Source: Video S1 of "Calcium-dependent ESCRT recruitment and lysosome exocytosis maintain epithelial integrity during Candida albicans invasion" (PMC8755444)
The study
The authors grow the fungus Candida albicans on TR146 cells, a human oral epithelial line, or add synthetic candidalysin, a peptide toxin secreted by its hyphae, and examine how the epithelial cells respond to invasion and to the toxin.

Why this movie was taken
It is part of the test of the toxin alone, with no fungus present. TR146 cells were transiently transfected with the cytosolic calcium sensor GCaMP6s (green, brighter when calcium rises) and treated with 30 µM synthetic candidalysin at time 0, in medium containing calcium. Live spinning-disk confocal imaging, single panel. The stated timing is one image every 20 s for 12 min, then thapsigargin (500 nM, a SERCA pump inhibitor used as a reporter control) for 3 min more. The file has 61 frames, more than that schedule gives, and no clock is printed, so the exact time of each frame and the frame of thapsigargin addition are unsure. Scale bar 20 µm.

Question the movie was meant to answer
Does cytosolic calcium change in individual cells after candidalysin is added, and if so, with what time course?

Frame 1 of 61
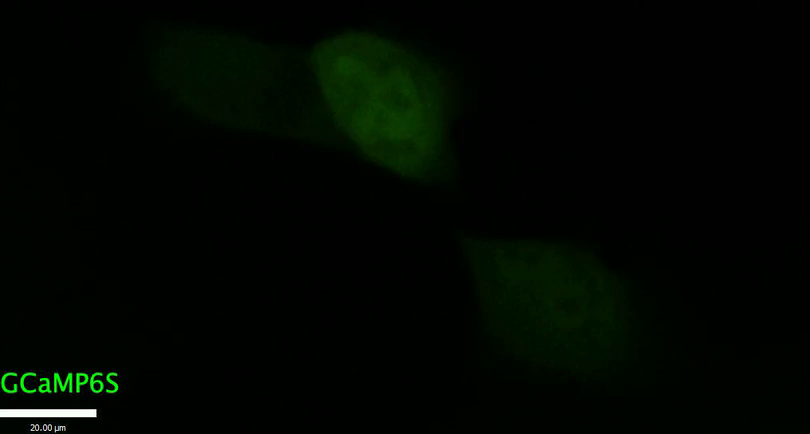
Three transfected TR146 oral epithelial cells are visible, all apparently close to resting calcium at the start of the exposure. GCaMP6s glows faintly and diffusely through each, with no flash, wave or bright patch at the membrane. One cell is clearly brighter than its neighbour and the separate third cell, but after transient transfection this may only reflect more sensor, so each cell has to be judged against its own baseline. Small dim areas inside the cells are probably organelles or nuclear structures that exclude the sensor. Untransfected cells may fill the dark space unseen.

Epithelial cells normally hold cytosolic calcium near 100 nM, against more than a millimolar outside. Plasma-membrane pumps export it and SERCA loads it into the ER, so even a small leak in the membrane can drive a large rise. Candidalysin is an amphipathic peptide known from other work to insert into and permeabilise epithelial membranes. The experiment asks whether 30 µM toxin, without the fungus, lets calcium in, and whether cells respond together or individually, briefly or lastingly. A rise alone would not separate entry from ER release, since external calcium is present. Thapsigargin, by blocking SERCA, later tests whether the sensor and stores can still respond.

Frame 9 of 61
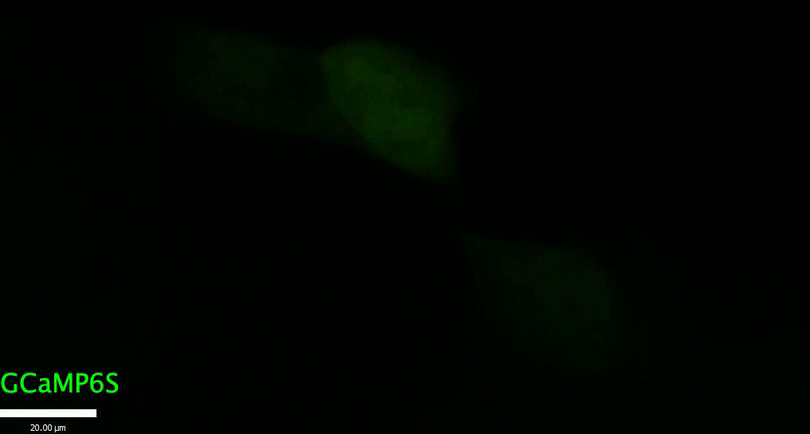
The toxin has not yet produced a visible calcium rise: roughly two to three minutes into exposure, all three cells are dimmer than at the start, with no flash, wave or bright rim where calcium might be entering. Most of the fall comes within the first few frames. GCaMP6s then stays low, and the brightest cell recovers only slightly, within the flicker between frames.

An early fall shared by separate cells could mean that calcium was slightly raised by the disturbance of adding the peptide, and that pumps then cleared it. Bleaching or a small focus shift, suggested by softer internal detail, could do the same. The first frame may therefore not be a true resting baseline, as I had assumed.

If candidalysin is already binding, any leak is still too small to outrun calcium export and ER uptake. In other work, amphipathic peptides often need time to gather and assemble in membranes, so a lag is plausible here.

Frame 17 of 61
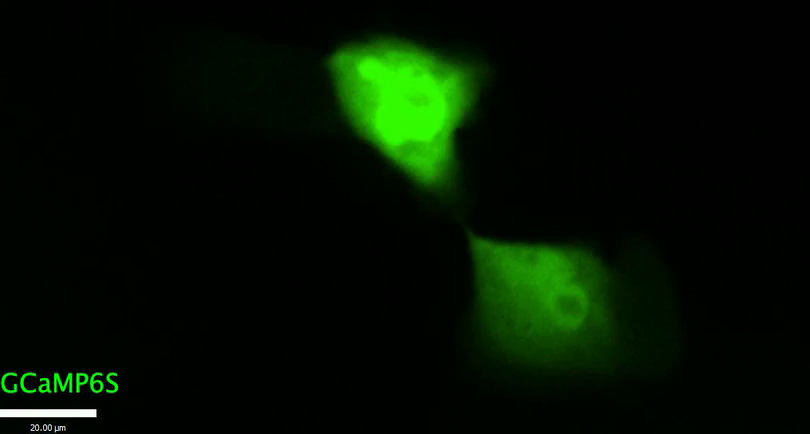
Calcium control now gives way cell by cell, roughly four to five minutes after toxin addition at 20 s per frame and well before thapsigargin is scheduled. The first to change is a fourth cell beyond the lower one, missed in my earlier count: over about four frames its very weak GCaMP6s signal rises several-fold, from its lower part to the whole cell, and then stays up. Its outline was already faintly in place, so this is probably a calcium rise and not a cell moving into view, although a focus change could contribute.

The upper cell then rises clearly and jumps to saturation in the next frame. The lower cell follows it: the side facing the upper cell more than doubles while the rest is still at rest, and one frame later the whole cell is bright. The left neighbour shows no rise and even fades.

The staggered onsets argue against an illumination or focus change. A lag followed by a steep rise fits candidalysin building up until entry outruns the pumps, probably amplified by ER release; release alone remains possible. In other work the peptide assembles into polymers whose loops insert as pores (PMC9522247). The start on the facing side could mark a local leak or a signal from the upper cell. The thin process between them may only be revealed by the stronger signal, so it does not prove that calcium passed through it.

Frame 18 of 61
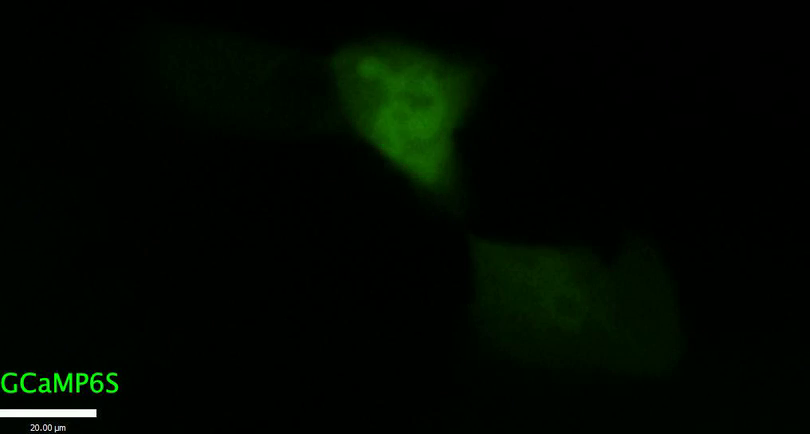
Both responding cells clear most of their calcium within a single frame interval, nominally about 20 s. GCaMP6s drops from saturation to a moderate glow in the upper cell and falls to a faint level in the lower one. This corrects my earlier wording that calcium control "gives way": in these two cells it was briefly overrun, and the rise was a transient.

A permanently open, large leak should have held calcium high, so entry or ER release probably slowed while plasma-membrane pumps and SERCA removed the load. That pattern fits a pulse of ER release, or brief, unstable peptide lesions; the frames cannot separate them. Sensor escaping from a ruptured cell could also dim it, but both cells keep their outlines, and a second rise would rule against major loss.

The fourth cell behaves differently and holds its small raised level, so its supply is sustained where the other two were pulsed. The left neighbour stays at rest. Because neither falls with the two bright cells, a field-wide loss of illumination is unlikely.

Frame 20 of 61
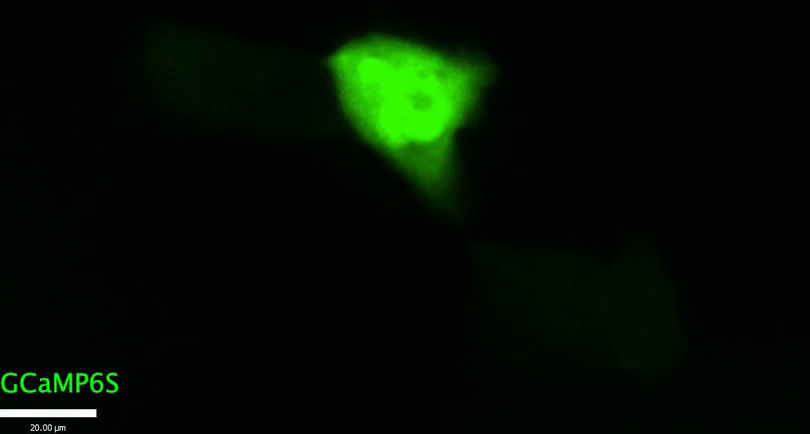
The upper cell starts a second calcium transient before it has fully cleared the first. Its GCaMP6s signal dims further for one more frame, still to about twice its level before the first rise, then returns close to saturation, nominally about a minute after the first peak. A second surge this strong shows the cell kept its sensor, so the earlier fall was real calcium clearance, and its pumps still worked.

The new rise is uneven: the cell body is very bright while the tapering tip lags, although the two were about equally bright before. That may be a wave caught on its way from body to tip, though a focus or shape change could contribute.

The left neighbour shows its first sign of a response, confined to the end farthest from the upper cell, where the weak signal about doubles for these two frames while the middle barely changes. It began while the upper cell was dim, so it is not spilled light. A local leak or a small patch of ER release that fails to spread would explain it.

The lower cell returns to rest and does not join in, so the near-shared first rise has not become a shared rhythm. Repeated release and refilling of ER stores, probably fed by calcium entry, would explain the upper cell; intermittent candidalysin lesions could too. Two peaks do not establish an oscillation. The fourth cell stays raised.

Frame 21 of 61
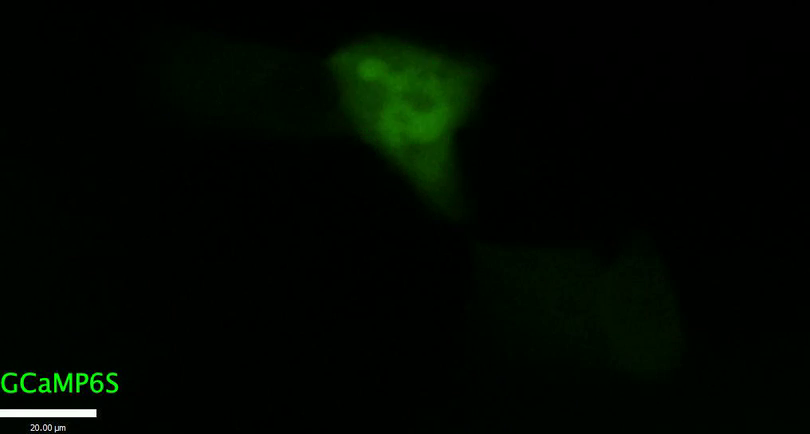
The upper cell now ends its second calcium surge almost as fast as the first: GCaMP6s falls from near saturation to a moderate glow within one frame interval, nominally 20 s. After two large loads, its pumps can still outpace whatever supplied the calcium. A steadily growing candidalysin leak would not readily produce this, so episodic supply remains the better reading, whether from ER release and refilling or from short-lived membrane lesions.

The tapering tip also dims, but less than the cell body, so the two are closer in brightness. I suggested a wave heading for the tip; no tip peak appears, though one could have passed between frames. The surge may instead have stayed mostly in the body. A rounded spot and the area around a dark inclusion remain brightest, probably reflecting local thickness or sensor distribution as much as calcium.

The left neighbour's far end falls back to rest in the same frame, so its local rise lasted only about two frames and did not recruit the rest of the cell. The lower cell stays at rest. The fourth cell eases slightly but remains well above its starting level.

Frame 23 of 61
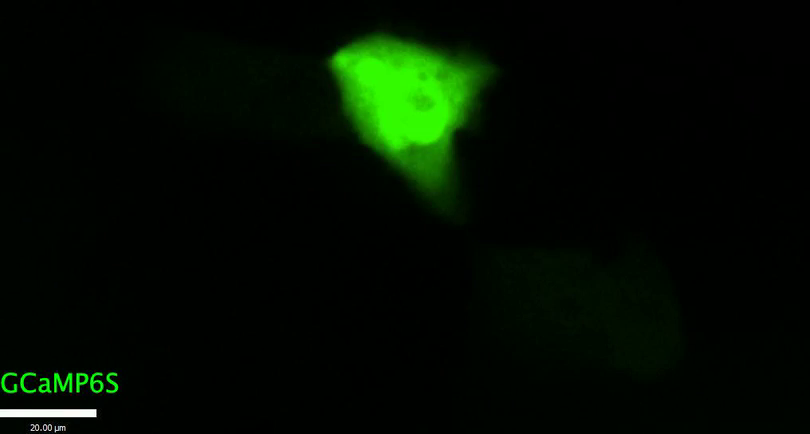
The upper cell has settled into a repeating calcium cycle: it finishes clearing its second load, with GCaMP6s back at the level it had before the first rise, then surges to saturation for a third time within one frame interval. The three peaks are evenly spaced, three frames or nominally about a minute apart. The trough after the second peak is deeper than the one after the first, so clearance has become more complete, not less. I earlier held back from calling this an oscillation; it now looks like one, though sparse sampling could hide faster spikes.

Regular timing and full recovery favour internal feedback, probably IP3-receptor release, SERCA refilling and calcium entry, over randomly opening candidalysin lesions. How the toxin would start this cycle remains unseen.

Calcium signal again runs far higher in the body than in the tapering tip. The repeat suggests body-centred release or a wave starting there, although greater body thickness could contribute. The lower cell and left neighbour stay at rest and the fourth cell keeps its steady small rise, so the cycle runs cell by cell.

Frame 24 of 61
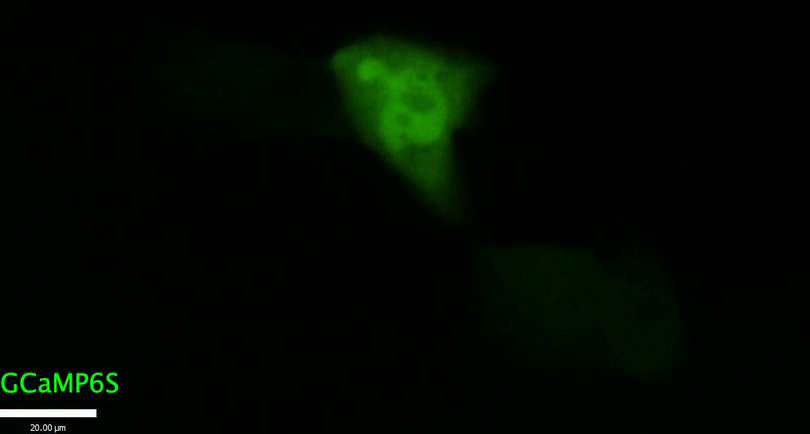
The upper cell ends its third calcium surge as abruptly as the first two, with GCaMP6s falling from saturation to a moderate glow in one frame interval, nominally about 20 s. Three similar falls suggest that clearance by SERCA and plasma-membrane pumps is not visibly failing, and that calcium supply again stops or slows sharply. This supports a self-limiting cycle over a steadily widening candidalysin leak, although saturated peaks hide any change in their true size.

As the glare fades, a rounded region about 13 µm across stays brighter than the surrounding cytoplasm and contains two dark inclusions. It is probably the nucleus, with nucleoli excluding sensor. My earlier body-centred release or wave may therefore partly be nuclear GCaMP6s and greater thickness. Calcium can enter through nuclear pores and may clear more slowly there, but uneven sensor could look the same.

The lower cell and left neighbour remain near their faint levels, without joining this cycle.

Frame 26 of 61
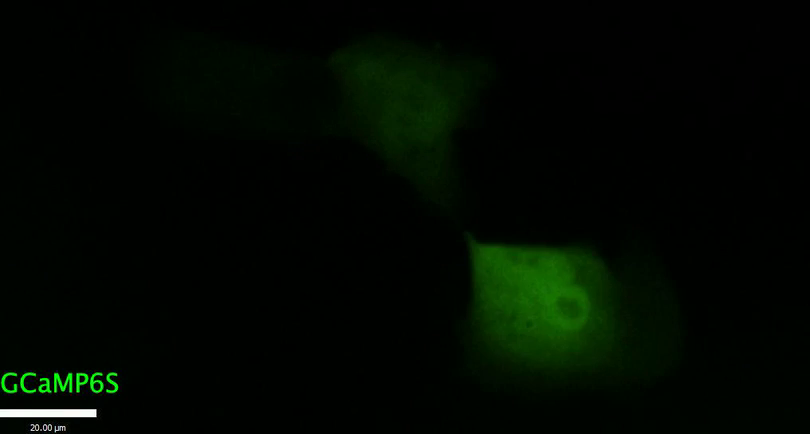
The lower cell now launches a second calcium transient of its own, nominally about three minutes after its first. GCaMP6s edges up over two frames, mainly on the side facing the upper cell and in the middle, then rises strongly there within one frame interval, while the far side reaches only about half that brightness. The first transient also began on the facing side, so the same part of the cell seems to lead. The long quiet spell was a recovered, excitable state, and the cell kept its working sensor.

The upper cell meanwhile clears its third load back to its resting level, then recovers only slightly. A one-minute rhythm would have put a fourth peak here, so my "evenly spaced" cycle is less regular than three peaks suggested; the small recovery may be a delayed onset.

The lower cell ignored the upper cell's last two surges and now rises while that cell is low, which argues against tight coupling, although a start on the facing side keeps a signal between them possible. A fixed weak spot on that membrane would look the same. Each cell probably sets its own interval by toxin load, IP3 level and store refilling; intermittent candidalysin lesions would also be cell-specific. The thin process toward the upper cell reappears with the stronger signal, without evidence of calcium passing through it.

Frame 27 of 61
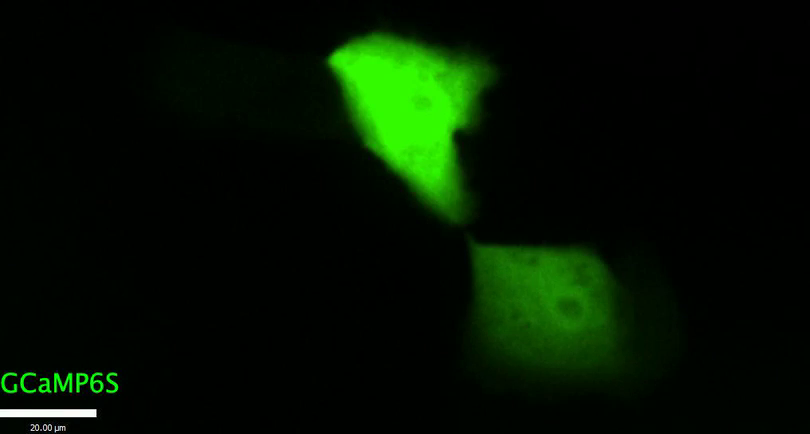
The upper cell fires a fourth calcium surge, going from near its trough to saturation within one frame interval, so the slight recovery in the last frame was probably its onset. This peak comes four frames after the third, nominally about 80 s instead of 60, so the cycle has lengthened for one round but not stopped. A variable pause followed by a full-sized jump fits ER release that waits for store refilling or IP3-receptor recovery, although intermittent candidalysin lesions could also vary. The tapering tip now brightens strongly as well, more than at the previous two peaks.

The lower cell is still filling: its GCaMP6s rises further, by about a quarter overall and most on the far side, which nearly doubles while the side facing the upper cell has almost levelled off. Calcium has therefore probably spread from the facing side across the cell.

I used the mismatch to argue against tight coupling, but both lower-cell rises have now come within about a frame of an upper-cell surge and began on the side toward it. Occasional coupling therefore remains possible, though two coincidences could be chance. The left neighbour stays at rest and the fourth cell shows no new rise.

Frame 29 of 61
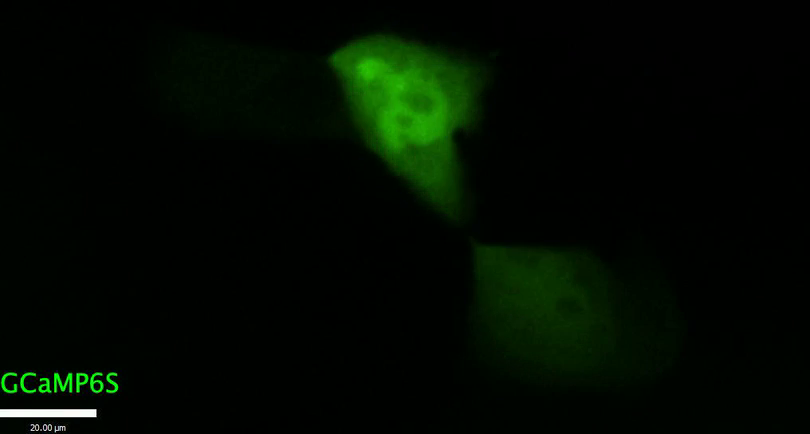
The upper cell takes longer to clear its fourth calcium surge. After each of the first three peaks, GCaMP6s fell to a moderate glow in one frame interval; this time the cell body is still very bright one frame later and reaches that level only after two, nominally about 40 s. Calcium supply may have lasted longer, or SERCA and plasma-membrane export may have slowed, but sampling the surge at a different phase could produce the same difference. One slower fall does not show failing pumps.

The cytoplasm dims first, while the probable nucleus and the rounded spot remain saturated, then fade too. Slower nuclear clearance fits, but more sensor or greater thickness would also keep those regions clipped for longer.

The lower cell clears its second transient steadily while its neighbour is still bright, but slowly: after two frames it is still about three times its resting level, where its first load was gone. The upper cell's fourth surge did not re-excite it, so any coupling is weak or blocked by a refractory period, yet a residual supply may be holding calcium up.

The left neighbour's far end brightens again for one frame, as it did around the upper cell's second peak, and fades without spreading. A repeat at the same end makes a local calcium source there more likely than chance flicker. The fourth cell drifts down slowly.

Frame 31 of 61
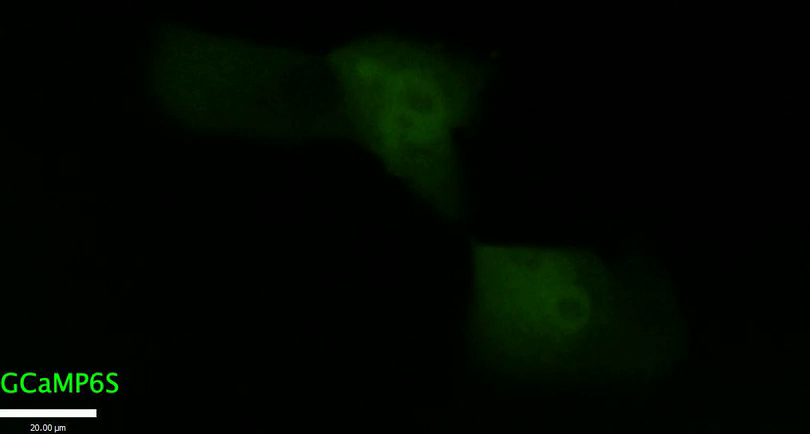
The left neighbour is starting a calcium rise as the upper cell completes its recovery. GCaMP6s brightens first at the end farthest from the upper cell, for the third time in the same place, but now it does not fade: one frame later the far end holds while the brightening extends through the middle toward the nucleus. The cell is still only about half as bright as the upper cell. Light spilling over cannot explain this, because the upper cell is dimming and the near end is the last to change. The place argues for a local source at the far end, perhaps a candidalysin leak or a patch of ER release that now begins to recruit its surroundings, over a signal passed from the upper cell.

The lower cell stops clearing and holds at about three times its resting level, even brightening slightly, and the rim around its dark inclusion becomes clearer, so a small focus shift could contribute.

The upper cell loses most of its remaining signal in one frame interval, then dims a little more. Clearance therefore stayed effective after the slower fourth decay, which weakens the case for failing pumps. No fifth peak has appeared four frames after the fourth, so this interval is already longer than the previous ones. Slower store refilling or weaker IP3 drive could explain the pause, as could lesions opening less often.

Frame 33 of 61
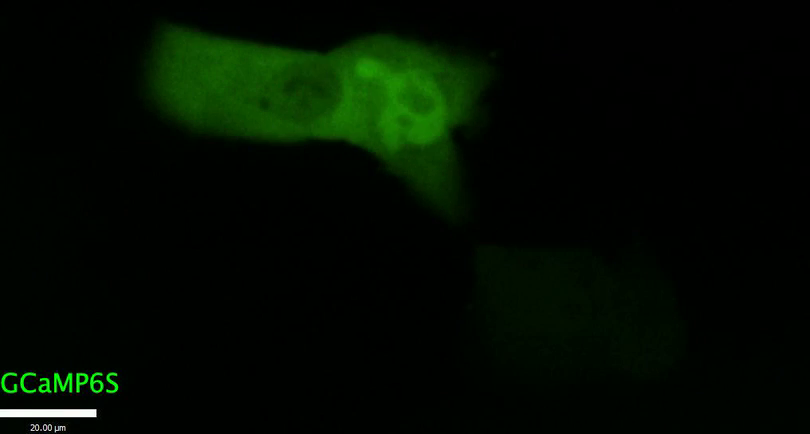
The left neighbour now mounts its first clear whole-cell calcium response, confirming the start I suspected. GCaMP6s climbs over two frames until this weakly labelled cell rivals the upper cell, so low expression had not hidden a steady rise; the cell simply responded later. This is still before the scheduled thapsigargin.

The far end still leads and the nuclear end catches up a frame later, which continues the spread from the far end and gives no support to a signal from the upper cell. The earlier brief brightenings at that end now look like local events that failed to spread, and this one succeeds. Its probable nucleus stays dark at first, then partly fills around darker nucleoli. Calcium may be reaching the nucleus late, but that nucleus may also hold less sensor than the upper cell's.

The upper cell rises with it, nominally two minutes after its fourth peak, in two steps and so far without saturating. Weaker ER release or partial refilling could slow this round. The near-shared timing could mean coincident toxin action as well as occasional coupling. The lower cell meanwhile clears almost to its resting level, so its small brightening was brief, and a field-wide illumination change is unlikely.

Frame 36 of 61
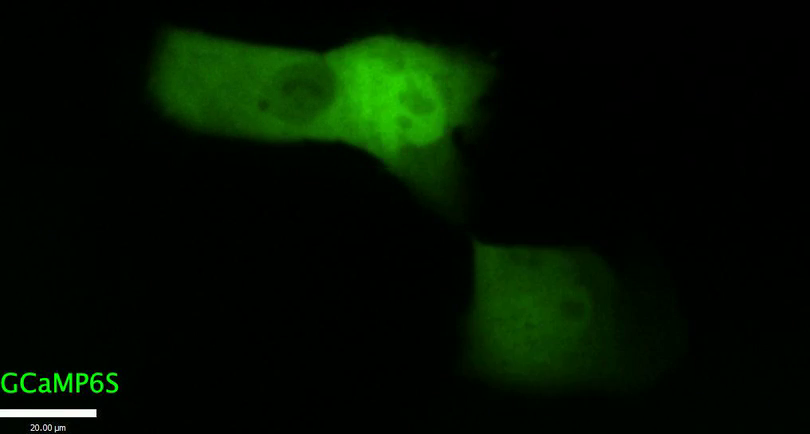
The neighbouring cells now handle calcium very differently: the left neighbour holds a plateau for about a minute, while the upper cell clears its fifth rise in one frame interval, sinks further, then surges a sixth time. Entry or ER release probably persists in the left cell, or its clearance is slower; a longer-lived candidalysin leak could also do this. Its bright edge stays sharp against the emptied upper cell, so calcium is not freely equilibrating between them. Its nucleus remains dark, making low nuclear sensor likelier than the late calcium arrival I suggested.

The lower cell fires a third time in the same frame, and the image catches its calcium wave in mid-passage: the side facing the upper cell and the middle are about seven to ten times brighter than a frame before, the bright region ends at a curved front near the dark inclusion, and the far margin is barely raised. Such a front suggests regenerative ER release spreading through the cell, better than entry through evenly spread lesions. All three of its rises have led from the facing side near an upper-cell surge, so coupling gains some support, though a fixed local leak there remains possible.

The upper cell's fifth rise never visibly saturated, but the strong sixth comes only three frames later, so its cycle has not run down. Nominally thapsigargin is due about now at 20 s per frame, so with uncertain timing its contribution cannot be fully excluded.

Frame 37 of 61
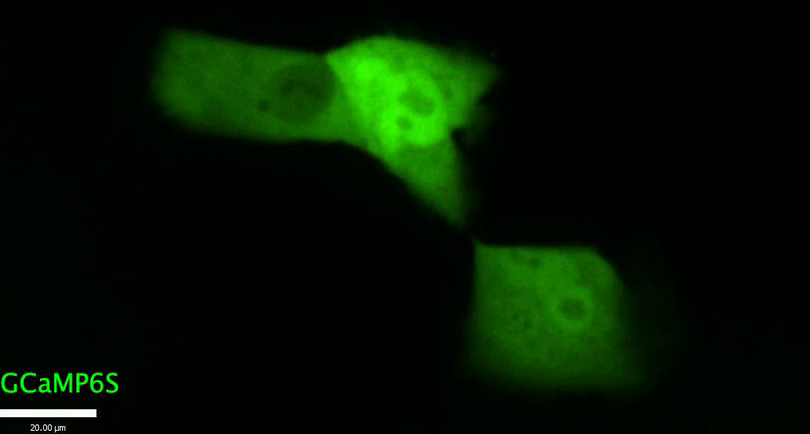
The upper and lower cells both carry their calcium rises further, while the left neighbour holds its plateau unchanged. In the lower cell the wave completes its crossing: the far side, nearly dark a frame ago, triples while the facing side rises only by about a quarter, so calcium takes no more than about one frame interval, nominally 20 s, to fill the remaining part. In the upper cell the surge now reaches the tapering tip: GCaMP6s there was faint one frame earlier, when the body was already bright, and is now clearly raised. I had suggested thickness alone could explain the dim tip, but that would not change between frames, so delayed spread from the body is again plausible. Both the tip and the lower cell also look sharper, so a focus shift probably adds to their gain.

The upper cell has not begun clearing this load one frame after its rise, unlike its first three surges. Longer entry or release, or slower SERCA uptake, would prolong it. Thapsigargin is nominally due now at 20 s per frame and could do so too, but the left cell's steady level gives no sign of a shared rise from SERCA block.

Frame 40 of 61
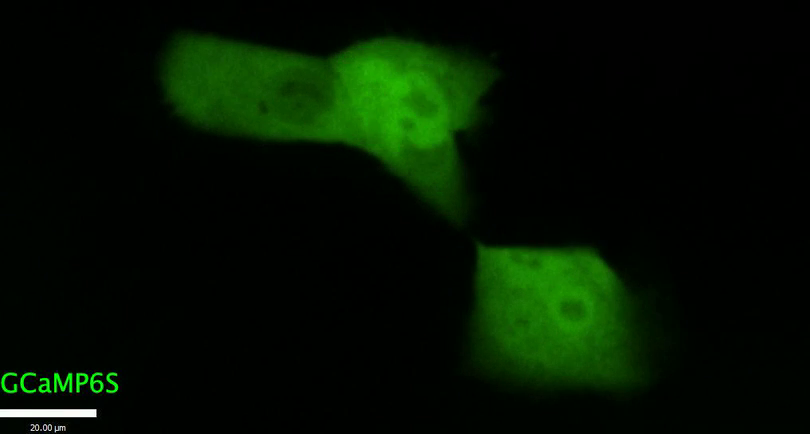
The cells have moved from brief spikes to sustained calcium: all three now stay raised together for nominally a minute, with no return to the dark troughs that separated earlier surges. The upper cell sheds its sixth load only partly and in uneven steps, with a small rebound on the way, whereas its first three peaks fell in one frame interval. The lower cell, whose earlier rises were short, keeps climbing until it approaches the upper cell's level. The left neighbour stays close to its plateau, easing by only a few per cent.

Slower clearance with persistent supply is what SERCA block by thapsigargin would give: the ER leaks without refilling, store-operated entry opens, and plasma-membrane pumps work alone. The timing fits only if frames are 20 s apart; if all 61 frames span the 15 min schedule, this is still the toxin-only phase. Accumulating candidalysin leaks or longer release cycles could look the same, and the left neighbour reached its plateau earlier than either other cell, so no single moment marks the change. The opposite trends in the upper and lower cells rule out a simple illumination change. All three keep sharp outlines and their sensor, so none has visibly ruptured.

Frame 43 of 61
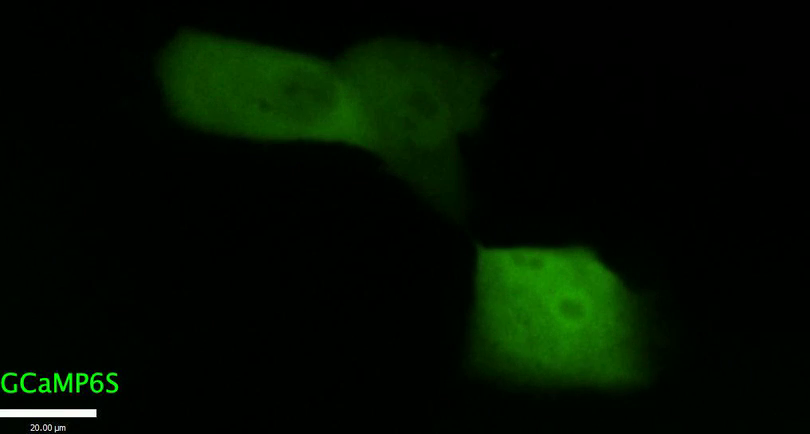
The three cells part ways again: the upper cell ends its prolonged sixth load, the left neighbour begins to come down, and the lower cell stays raised. The upper cell's GCaMP6s declines gradually at first, then drops sharply within the last frame interval, nominally 20 s, through body, nucleus and tip, until it is dimmer than the left neighbour. Calcium supply there has probably fallen and clearance is still strong.

My suggestion of a shared move to sustained calcium under SERCA block now looks weaker for this cell, because such a fast fall resembles its earlier spikes. Thapsigargin is not excluded, since plasma-membrane pumps can clear calcium once ER release wanes, but continued store-operated entry would oppose so deep a fall. Sensor loss seems unlikely with the outline intact, and another rise would settle it.

The lower cell reaches its highest sustained level so far and holds close to it. The left neighbour loses nearly a fifth of its signal in three frames, while its end stands out against the emptied upper cell. Because the lower cell does not fade with it, bleaching or a dimmer lamp is an unlikely cause; its supply is probably weakening. Persistent entry, through store-operated channels or candidalysin lesions, could maintain the lower cell, so the balance between supply and clearance remains specific to each cell.

